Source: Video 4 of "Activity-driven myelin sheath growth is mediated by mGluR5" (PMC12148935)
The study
The authors use drugs, mutants, calcium imaging and light stimulation of neurons in living zebrafish larvae to test whether the glutamate receptor mGluR5 plays a part in myelination by oligodendrocytes.

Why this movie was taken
It belongs to a set comparing wild-type fish and grm5a/grm5b double mutants (the two zebrafish mGluR5 genes), given vehicle (DMSO) or the mGluR5 agonist CHPG. This is a CHPG-treated wild-type Tg(mbp:memGCaMP7s) larva. Membrane-tethered GCaMP7s in myelinating oligodendrocytes is brighter when calcium rises. Such recordings were made in the dorsal spinal cord by Airyscan confocal microscopy, about one ten-plane stack per second; the sodium channel blocker tricaine was used to lower network activity. The caption calls this the AQuA2 output, meaning software that marks detected calcium events in false colour; the first and last frames are plain greyscale. There is one panel, with no printed clock or scale bar in those frames; the playback interval, image scale and exact time after treatment are not stated.

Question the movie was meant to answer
Does the calcium signal in myelin change during the recording in a CHPG-treated wild-type fish, and if so where, how strongly and for how long?

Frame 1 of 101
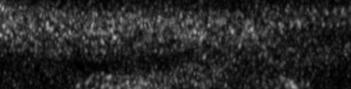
Oligodendrocytes in the larval dorsal spinal cord wrap axons in myelin sheaths, and the mbp promoter restricts GCaMP7s to the membranes of these cells, so local brightening should report calcium rising just beneath the sheath membrane. The dim, grainy band running lengthwise is probably a tract of many closely packed sheaths, with another labelled region entering at its edge beyond a darker gap. Individual sheaths and cell bodies cannot be separated here.

In other cells, glutamate binding to mGluR5 activates Gq and phospholipase C, and the resulting IP3 releases calcium from the endoplasmic reticulum. In developing sheaths, other work links calcium transients to sheath growth or retraction, depending on their size and duration. CHPG activates mGluR5 without needing axonal glutamate, while tricaine dampens firing, so the test is whether receptor activation can drive myelin calcium when the network is quiet. Receptors on neurons or astrocytes could still contribute indirectly.

For now the myelin looks to be near a resting level: the signal is low and spread along the tract, and no sheath stands out as a continuous bright segment. The small bright grains are probably mostly detector noise at low signal, and one frame cannot establish a true baseline or exclude a weak event.

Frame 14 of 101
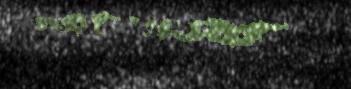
Myelin calcium has not detectably risen yet, although AQuA2 is already marking a stretch of the tract as active. It marks nothing through frame 9, one tiny focus at frame 10, scattered patches by frame 12 and a long domain by frame 14, broad and nearly continuous around the first focus but broken farther along. Yet in the unmarked recording of the same scene, GCaMP7s inside the marked area stays at its resting brightness through frame 14, within the noise of a few percent.

The growing mark is therefore probably the early edge the software assigns to an event, perhaps by drawing on later frames, and not calcium seen to rise. Neither its first focus nor the order in which its patches appear can be read as an initiation site or a path of spread.

The myelin thus stays quiet with the agonist presumably present, so CHPG is not holding calcium visibly above rest here. In other cells IP3 can build up silently before its receptors open together, so a quiet lead-in would not exclude mGluR5 signalling, but nothing in these frames reports it. The neighbouring labelled region across the dark gap is also quiet and unmarked.

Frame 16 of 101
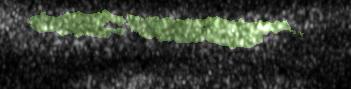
Myelin calcium now rises abruptly at one end of the marked stretch. GCaMP7s was still at rest in frame 15, yet by frame 16 it has more than doubled, noise aside, in most of the near segment between the first focus and the tapered end. The middle and far domain stay at resting brightness although both are marked, so the merging of the two domains and the narrow break between them say nothing about calcium there.

The near segment, about a third of the stretch, switches on within one frame, so where inside it the rise began cannot be resolved. The first focus lies at its inner margin and brightens less than the membrane toward the tapered end, so it is not clearly the origin.

So sharp a step, perhaps a second if each frame is one stack, suits regenerative release, in which calcium sensitises neighbouring IP3 receptors on the endoplasmic reticulum, but a burst of calcium entry would look the same. The neighbouring labelled region does not brighten, which argues against a field-wide brightness change.

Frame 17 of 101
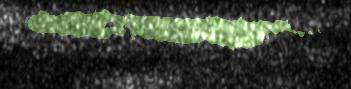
The myelin calcium rise is now advancing along the tract. GCaMP7s stays high in the near segment that switched on one frame earlier, so that jump was not single-frame noise, and a new gain appears just beyond the first focus: the adjacent part of the middle nearly doubles and the next part rises by about half. Farther on, the gain fades into noise, and the far domain is still close to rest despite being marked.

Calcium therefore has a leading edge, high behind and near resting ahead, moving away from the tapered end. That gradient fits calcium-sensitised store release recruiting the next stretch of membrane, although neighbouring sheaths rising after different delays could produce it, and one step cannot establish a wave.

The ragged junction between the two marked domains lies ahead of the rise, so it shows no barrier yet. Toward the tapered end no further gain is visible, and the neighbouring labelled region remains quiet.

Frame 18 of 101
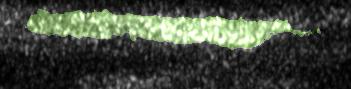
The leading edge of high calcium has moved through the middle of the tract and is entering the far domain. GCaMP7s in the middle now reaches the level of the near segment, membrane around the former junction is up by roughly half to three-quarters, and the outermost far end has gained only a quarter or so. The near segment remains bright, so calcium there has not visibly begun to fall.

Over three frames, high calcium has appeared first in the near segment, then in the middle, and is now passing the junction. The sequence strengthens the case for a wave that recruits resting myelin as it goes, perhaps through calcium-sensitised IP3 receptors, although adjacent sheaths rising with different delays would look the same.

The signal shows no clear step at the junction, so if sheaths abut there, the border does not visibly block the rise. The neighbouring labelled region stays at rest, and the response is confined to this stretch.

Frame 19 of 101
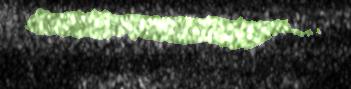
The calcium rise in myelin has now carried well into the far domain. GCaMP7s brightens strongly just beyond the former junction, reaching the level of the middle, and less toward the outermost end, which has risen by only about half. The middle stays bright, and the near segment no longer gains.

High calcium has therefore moved from the near segment through the middle to the far domain over about four frames, crossing the junction without an obvious halt. Each part goes from rest to near its plateau in two frames or so, and the rise is not weaker farther from the start. Passive spread from one source would fade and slow with distance, so this favours regeneration along the way, probably store release in which calcium sensitises neighbouring IP3 receptors, within one long sheath or between coupled ones. Graded delays among separate sheaths remain possible.

The neighbouring labelled region stays at rest. Whether CHPG triggered the event cannot be judged without the vehicle and mutant fish.

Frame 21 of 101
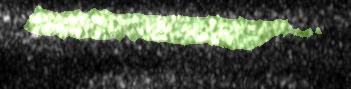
The calcium rise in myelin has now reached the outermost end of the far domain, completing its passage along the stretch. GCaMP7s there climbs in two steps, at frames 20 and 21, to match the levels seen elsewhere. The time of half-rise gets later almost linearly with distance from the first focus, about three and a half frames to the far end, so the rise crosses roughly a fifth of the whole stretch per frame.

This steady, undiminished advance fits a travelling regenerative wave better than a uniform rise or passive diffusion, although finely graded delays among separate sheaths could mimic it. High calcium fills in behind the front and stays, so the wave is a switching-on that leaves a plateau and not a narrow crest. Part of the near segment looks duller in the latest frame alone, too brief to call a recovery.

The bright zone ends rather sharply at the far end, where a sheath border could lie, with at most faint brightening beyond. The neighbouring labelled region remains at rest.

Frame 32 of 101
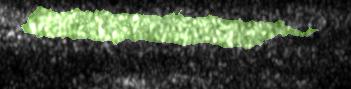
Calcium has held near its peak along the whole engaged stretch of myelin and is now falling throughout it. GCaMP7s stays at about two and a half times its resting brightness from end to end until about frame 27, then drops to roughly 70% of its peak gain at frame 30 and 55% at frame 32, in the middle and far domain as well as near the first focus. The dimming seen near the first focus at frame 21 did not last.

The rise was staggered, but the fall is roughly shared, so membrane that switched on later is not staying high correspondingly longer. This fits a spreading onset followed by a plateau in which release or entry balances removal, until the drive ends everywhere at about the same time and pumps into the endoplasmic reticulum and out of the cell probably gain the upper hand. Slow GCaMP7s decay could lengthen the apparent plateau and blur any order in the fall. The territory keeps its length because calcium remains above the detection threshold, and the neighbouring labelled region is still quiet.

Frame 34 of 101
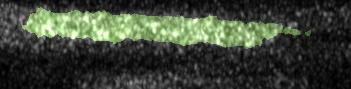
Myelin calcium is still being cleared, slowly and along the whole engaged stretch. GCaMP7s dims a little further over these two frames, with more dull membrane between the remaining bright grains in the broad part around the first focus and in the middle. The far domain also looks duller, but any regional difference is within the grain-to-grain flicker, so no direction of recovery can be read.

The first retreat of the marked territory is at the thin trail beyond the tapered end, which shortens slightly and then breaks, leaving an isolated fragment. The trail holds little sensor, its resting brightness being close to that of the dark gap, although its proportional rise was nearly as large as elsewhere. A shared fall would therefore take it below threshold first; early recovery near the initiation site is not required. The main body keeps its width and length, so its calcium remains above threshold.

A gradual decline fits pumps outpacing a waning release or entry, although GCaMP7s unbinding probably slows the apparent fall. The neighbouring labelled region remains unmarked.

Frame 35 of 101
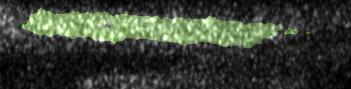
Clearance of myelin calcium continues along the engaged stretch, and more of its dimmest membrane is now crossing back below the detection threshold. GCaMP7s dims in the outer far domain, where broad bright patches give way to smaller grains on duller membrane, and by a similar amount around the first focus. Parts of the middle hold or flicker upward, so the differences follow no order along the tract.

The trail beyond the tapered end has separated from the main territory, leaving a short fragment and a shrinking speck. The far end narrows slightly, and a pinhole opens inside the far domain. Loss at both ends suits a shared decline eroding membrane that holds little sensor or rose less, better than a recovery front travelling from one site, although the pinhole may be only noise near threshold.

Pumps probably still outpace the remaining release or entry. The main body stays marked, so its calcium has not returned to rest, and the neighbouring labelled region remains unmarked.

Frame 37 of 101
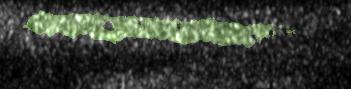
Myelin calcium is falling below the detection threshold at scattered points inside the engaged stretch, no longer mainly at its ends. The far-domain pinhole widens in both frames, so I no longer think it was only threshold noise. Smaller gaps open in the middle and near the tapered end by frame 37, while the fragment beyond that end breaks into specks. GCaMP7s dims modestly overall, leaving bright grains among duller membrane.

Separate holes appearing along the whole length support a shared decline that exposes local differences, rather than a recovery front. Membrane at the holes may have risen less, cleared calcium faster through denser pumps, or simply contain less sensor; a narrow space between adjacent sheaths would look similar. Removal probably still exceeds residual release or entry, but most of the territory remains above threshold, so recovery is incomplete. The neighbouring labelled region is still unmarked.

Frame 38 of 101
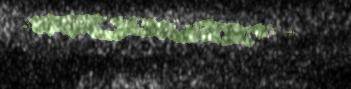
Myelin calcium is dropping below the detection threshold faster in this step, and the engaged stretch is now losing width as well as opening holes. In the far domain and the middle, gaps that were enclosed one frame ago widen and break through the margin facing away from the dark gap, and the opposite margin also recedes in places. The middle narrows to a ragged band. The broad part around the first focus keeps most of its width, though a new hole opens there, while the outermost far end frays and the trail beyond the tapered end is almost gone.

GCaMP7s itself dims only modestly, and some grains just outside the new margin still glow. The abrupt loss of area therefore probably reflects a gradual shared decline carrying much weakly engaged membrane past threshold together, rather than sudden faster pumping. Flanks may fall first because they hold less sensor, lie partly out of focus, or belong to sheaths that rose less. The neighbouring labelled region stays unmarked.

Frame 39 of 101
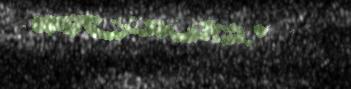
Myelin calcium keeps falling toward rest, and the engaged stretch is breaking into pieces. The tapered end has separated from the broad part as a small island, the trail beyond it has gone, and the broad part around the first focus, which had kept most of its width, is now riddled with gaps and narrower. In the far domain the large gap opens wide along the margin facing away from the dark gap, leaving a narrow strand of high-calcium myelin along the opposite side, yet the outermost segment stays comparatively full.

The initiation side is therefore eroding more than the outermost far domain in this step. That could mean myelin that rose first is recovering first, but the middle narrowed earlier, so patchy thresholding of a shared decline still fits better. The surviving strand may be one sheath or its better-focused, sensor-rich membrane. GCaMP7s dims only modestly and bright grains persist, so clearance is probably still gradual. The neighbouring labelled region remains unmarked.

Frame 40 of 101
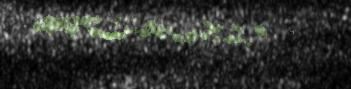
Myelin calcium is approaching rest along the whole stretch, although the marked area suggests a difference: membrane around the first focus breaks into small islands and the strand in the middle thins, while the outermost far domain remains the largest coherent piece, losing only a little at its tip and flanks.

GCaMP7s itself does not support slower recovery there. In the unmarked recording the signal has fallen to about a fifth of its peak gain, with scatter but no steady gradient, both near the first focus and in the outermost far domain, and the time to half-fall shows no clear trend along the tract. The far segment probably stays marked longer because it is brighter at rest, holding more sensor or lying in better focus, so the same proportional rise clears threshold more easily. A shared decline with patchy thresholding still fits best, and myelin that rose first is not visibly clearing first.

Removal probably still exceeds any residual release or entry. The neighbouring labelled region remains unmarked, so the response has stayed local.

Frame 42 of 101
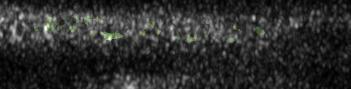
Myelin calcium is nearing rest along most of the engaged stretch, including the outermost far domain that had held out longest. That segment breaks into islands at frame 41 and is reduced to specks by frame 42, and the islands around the first focus shrink over the same two frames. GCaMP7s is then close to the grainy level of the tract before the event, but still holds about a sixth of its peak gain, so recovery is not complete where the marks have gone.

The far domain lags by only a few frames even in the marks, as expected of a nearly shared decline with local differences in sensor. The largest survivor is the short strand in the far domain beside the dark gap, still bright in a compact patch. It may be one sheath with slower clearance or prolonged release, or simply membrane richer in sensor.

From the abrupt rise at frame 16 to this near-extinction takes about 26 frames, roughly half a minute if each is one stack. Pumps have probably overtaken release or entry almost everywhere. The neighbouring labelled region remains unmarked.

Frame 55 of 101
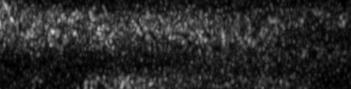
Myelin calcium has now settled almost back to its resting level along the whole engaged stretch, and no new rise follows. By frame 44 only the compact patch in the far-domain strand and a faint speck in the outermost far domain remain marked. The patch lasts as a dim speck to about frame 47, and nothing is marked after that. GCaMP7s in the patch was still near half its peak gain through frame 44, when the stretch as a whole held under a fifth, which suggests a local tail of slow clearance or residual release more than sensor-rich membrane, although so few grains cannot settle it.

Across the stretch the fall is smooth, losing about two-thirds of the remaining gain every nine frames or so. A few percent is left at frame 55. The visible transient therefore runs from frame 16 to the high forties, a little over 30 frames, and stays above half its peak for about 16, perhaps 16 seconds if each frame is one stack.

CHPG, if still present, is not sustaining a continuous detectable rise here. Receptor desensitisation, partly refilled stores or simply infrequent spontaneous events could each explain the quiet interval.

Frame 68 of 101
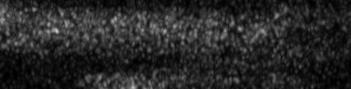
Myelin calcium stays at rest, with no new event marked in either the previously engaged stretch or the neighbouring labelled region, and the last few percent of the earlier tail has gone by about frame 60. GCaMP7s only flickers: small bright spots in the outer far domain at frames 66 and 68 lie close to each other but do not persist between, build or spread along the tract, so they are probably noise, though a weak, brief local transient cannot be excluded.

The tract has now been unmarked for about 20 frames, perhaps 20 seconds, so the earlier rise behaves as a discrete transient rather than the start of a sustained or rapidly repeating response. In cultured astrocytes, mGluR5 agonists give either repeated calcium oscillations or a peak followed by a plateau, depending on the cell type (PMC10886878). A slower rhythm therefore remains possible, as do receptor desensitisation and stores that are still refilling. A spontaneous event unrelated to CHPG would leave the same silence, and rises too small for this grainy signal could be missed.

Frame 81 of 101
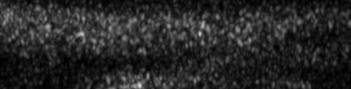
Myelin calcium remains at rest through frame 81, with no event marked in the tract or in the neighbouring labelled region. Brighter GCaMP7s grains appear in different places from one sampled frame to the next, and none persists, grows or recruits the membrane beside it, as the near segment did when the earlier rise spread. They are most likely noise at low signal, though very brief or weak microdomain transients could be hidden among them.

The quiet period now exceeds 30 frames, about as long as the whole visible event. This makes fast oscillation under continued mGluR5 activation less likely here, but a cycle of more than a minute is still open. Incomplete store refilling or receptor desensitisation could keep the myelin silent, and so could a low spontaneous event rate with no CHPG involvement. A single transient in one fish cannot separate these.

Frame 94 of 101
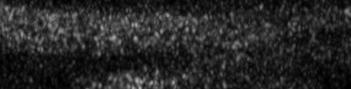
Myelin calcium stays at rest through frame 94, with no event marked in the tract or the neighbouring labelled region. GCaMP7s shows one brighter grain in the outer far domain at frame 90, near where spots flickered at frames 66 and 68, but it is gone by the next frame without recruiting adjacent membrane, so it is most likely noise. A microdomain transient lasting about a second cannot be excluded.

The silence has now clearly outlasted the earlier event. About 78 frames have passed since calcium visibly rose at frame 16, so any detectable repeat in this stretch would need an onset-to-onset interval longer than roughly 78 seconds, if each frame is one stack. That tightens my earlier limit of just over a minute and makes oscillations tens of seconds apart unlikely here. Receptor desensitisation, slow store refilling or a rare spontaneous event remain compatible, and the few frames left can hardly separate them.

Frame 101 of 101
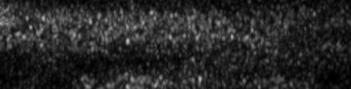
Myelin calcium ends the recording at rest, with no second event marked in the tract or the neighbouring labelled region. Isolated GCaMP7s grains brighten at frame 96 where the tract leaves the field beyond the far end and at frame 97 near the first focus, but do not persist or recruit adjacent membrane. At frame 101 the tract is no brighter where it leaves the field than in the other quiet frames.

This stretch therefore produced one long transient: an abrupt start at frame 16, a front that crossed the stretch in about four frames, a plateau at roughly two and a half times resting brightness until about frame 27, then a shared, gradual decline that falls below detection in the high forties. More than 50 unmarked frames follow.

A spreading onset and a plateau would suit IP3-driven store release downstream of mGluR5, but calcium entry, indirect signals from neurons or astrocytes, and spontaneous activity remain possible. Attributing the event to CHPG needs event rates from many vehicle-treated and grm5a/grm5b mutant larvae, not one transient.

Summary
Oligodendrocytes wrap spinal axons in myelin, and membrane-tethered GCaMP7s reports calcium beside their membranes. The myelin is at rest through frame 15. AQuA2 marks a focus at frame 10 and a long stretch by frame 14, but GCaMP7s in the matching unmarked recording does not brighten there, so the early marks lead the calcium. At frame 16 calcium jumps in the segment between the first focus and the tapered end, then a front crosses the middle at 17–18 and the far domain at 18–21. The whole stretch holds near its peak until about frame 27. It then falls together, to half by about frame 33, and breaks into islands by frames 38–42. The last mark fades at about frame 47, and a tail of a few percent is gone by about frame 60. If each frame is one stack, calcium stays above half its peak for some 16 seconds and above detection for a little over 30. In other cells, mGluR5 acts through Gq and IP3 to release stored calcium, which could drive such a rise before pumps clear it, but calcium entry would also fit. The neighbouring labelled region stays quiet throughout.

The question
Yes, myelin calcium changes: one long stretch of the tract undergoes a single transient, from frame 16 to the high forties. Frame 1 shows the quiet start, frames 16–21 the spread, frames 37 and 42 the recovery, and frame 101 the return to rest. In the unmarked recording, peak brightness is roughly two and a half times the resting level, on the display scale and without background correction, so this is an estimate and not a true ΔF/F. Location, order and duration in frames are answered clearly, strength approximately. Seconds depend on an assumed frame rate, and individual sheaths are unresolved. The movie cannot show that CHPG or mGluR5 caused the event: the companion AQuA2 films of vehicle-treated wild-type and of vehicle- and CHPG-treated mutant fish also contain marked myelin events, so a drug effect would lie in rates, sizes or durations across many larvae. CHPG can also activate mammalian mGluR1 (PMC3416681), which makes the mutants the stronger control.

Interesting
First, calcium spreads along the stretch as a front of nearly constant speed and undiminished height (frames 16–21) but falls almost together (29–42). This could mean regenerative onset with clearance distributed along the sheath. Confidence is high for the pattern and low for the mechanism, since separate sheaths with graded delays could mimic it. Faster imaging of single labelled sheaths, with IP3-receptor or calcium-entry blockers, would test it.

Second, the response stays within one territory while the neighbouring labelled region is silent. It may be one sheath, or several sheaths of one oligodendrocyte sharing calcium or input. Confidence is high that the response is local, low about what sets the boundary. Mosaic labelling with a second membrane colour, plus axonal calcium imaging, could tell these apart.

Third, a compact patch in the far domain outlasts the rest (frames 42–47), keeping near half its peak gain when the stretch as a whole is under a fifth. It might be a site of slow clearance or prolonged release; being rich in sensor alone would not raise its proportional signal. Confidence is low because it spans few grains and was picked out because it stayed marked. Repeated events would show whether it recurs; an endoplasmic reticulum marker could link it to stores.

